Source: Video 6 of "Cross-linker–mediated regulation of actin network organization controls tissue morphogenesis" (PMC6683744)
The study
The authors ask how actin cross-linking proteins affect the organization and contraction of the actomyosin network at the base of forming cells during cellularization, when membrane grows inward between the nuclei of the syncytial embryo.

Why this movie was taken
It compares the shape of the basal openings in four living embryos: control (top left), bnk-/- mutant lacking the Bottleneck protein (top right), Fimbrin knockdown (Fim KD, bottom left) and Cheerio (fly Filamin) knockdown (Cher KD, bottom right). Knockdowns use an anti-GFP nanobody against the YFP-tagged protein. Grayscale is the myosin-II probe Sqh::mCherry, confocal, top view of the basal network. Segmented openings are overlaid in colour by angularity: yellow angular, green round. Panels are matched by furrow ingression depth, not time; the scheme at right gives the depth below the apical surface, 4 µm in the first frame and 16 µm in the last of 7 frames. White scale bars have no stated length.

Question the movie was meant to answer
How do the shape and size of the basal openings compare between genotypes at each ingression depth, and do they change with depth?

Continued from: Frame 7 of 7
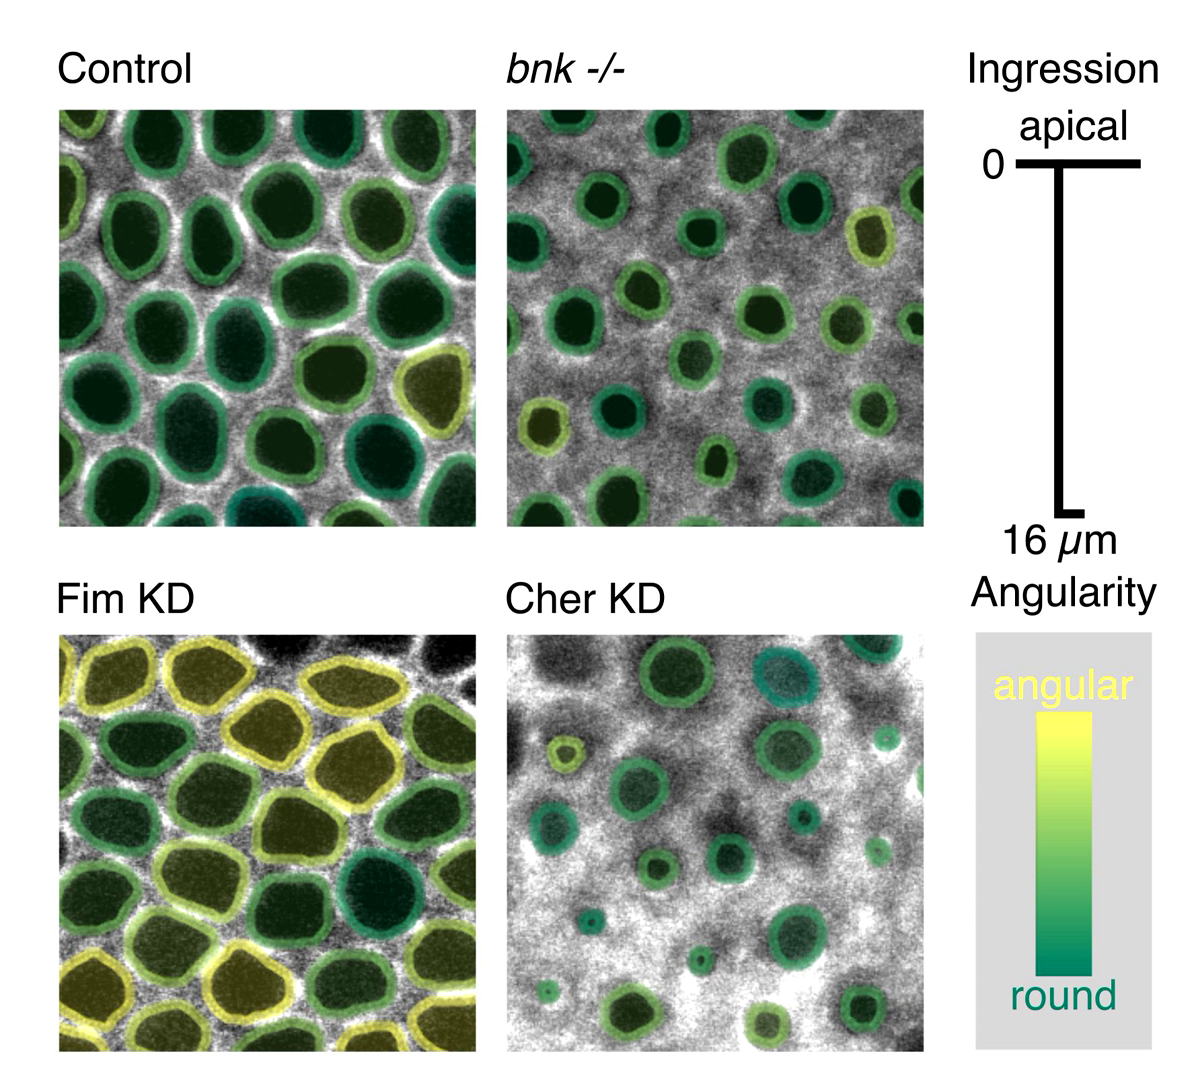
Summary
During cellularization, the myosin-rich furrow fronts form a shared basal network that later resolves into separate contractile rings. Frames are matched by depth, so rates cannot be compared. In the companion movies of single embryos, furrows take about 6 min to go from 7 to 10 µm in control and Fim KD but at least 15 min without Bottleneck and in Cher KD, so the deeper frames of those two probably follow a longer period of contraction.

In control, angular openings at 4 µm widened by 5 µm as their borders tightened. Angularity fell most between 4 and 6 µm, paused at 7 µm and fell again by 10 µm. Narrowing began at 9 µm, partly in the same openings that were rounding, and was general by 16 µm, when outlined area was about a third below its peak.

Without Bottleneck, openings were already small, round and widely spaced at 4 µm, with myosin spread between them instead of along shared edges. They widened slightly at 5 µm, kept their average size until 7 µm, then narrowed through 16 µm by nearly half.

Fim KD openings stayed packed and polygonal through 10 µm, softening in part at 9 µm and partly reversing at 10 µm. By 16 µm they had narrowed and partly rounded, which suggests a delayed, uneven transition.

Cher KD openings began mostly round amid patchy myosin and did not widen. Some constricted from 7 µm, all that could be followed narrowed at 9 µm by very different amounts, and by 16 µm a few were nearly shut, probably because force was poorly balanced.

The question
The movie answers this clearly for shape and relative size, but only partly for mechanism. Control goes from angular to round (frames 1 to 3, then 5 and 6), begins to narrow at frame 5 and shrinks generally by frame 7. Openings without Bottleneck are smaller than control at every depth and mostly round, though less so in frame 7, when they score about as angular as control; they shrink late (frames 5 to 7). Fim KD openings match control at 4 µm, are more angular from 5 µm (frame 2) and remain so on average at 16 µm, although they narrow in the last interval as much as control does. Cher KD openings are mostly round, with transient angular ones, and become the smallest on average but very unequal (frames 4 to 7). One embryo per genotype leaves variability unknown, and tension was not measured.

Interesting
1. Rounding does not predict closure or evenness. Cher KD and Bottleneck-deficient openings are both mostly round, yet relative size spread more than triples in the first between 6 and 16 µm and stays near its starting value in the second, apart from a temporary rise at 9 to 10 µm. Cheerio may spread force between neighbours while Bottleneck organizes the early network. The size pattern is clear here, but the cause is a guess. Laser cuts between neighbouring openings, with recoil measured, would test it.

2. Fim KD openings soften in patches, and an upper group stays angular from 7 to 16 µm. Local tension or uneven residual Fimbrin could hold neighbours in the same state. I am moderately sure of the clustering. Mapping angularity over larger fields and more embryos, alongside residual Fimbrin, would test it.

3. Myosin-poor zones surround some closing Cher KD openings from 9 to 16 µm. Rings may be pulling myosin inward, or the furrow front may lie at uneven depths. My confidence is low. Z-stacks with a membrane marker, plus myosin flow tracking, would separate these.

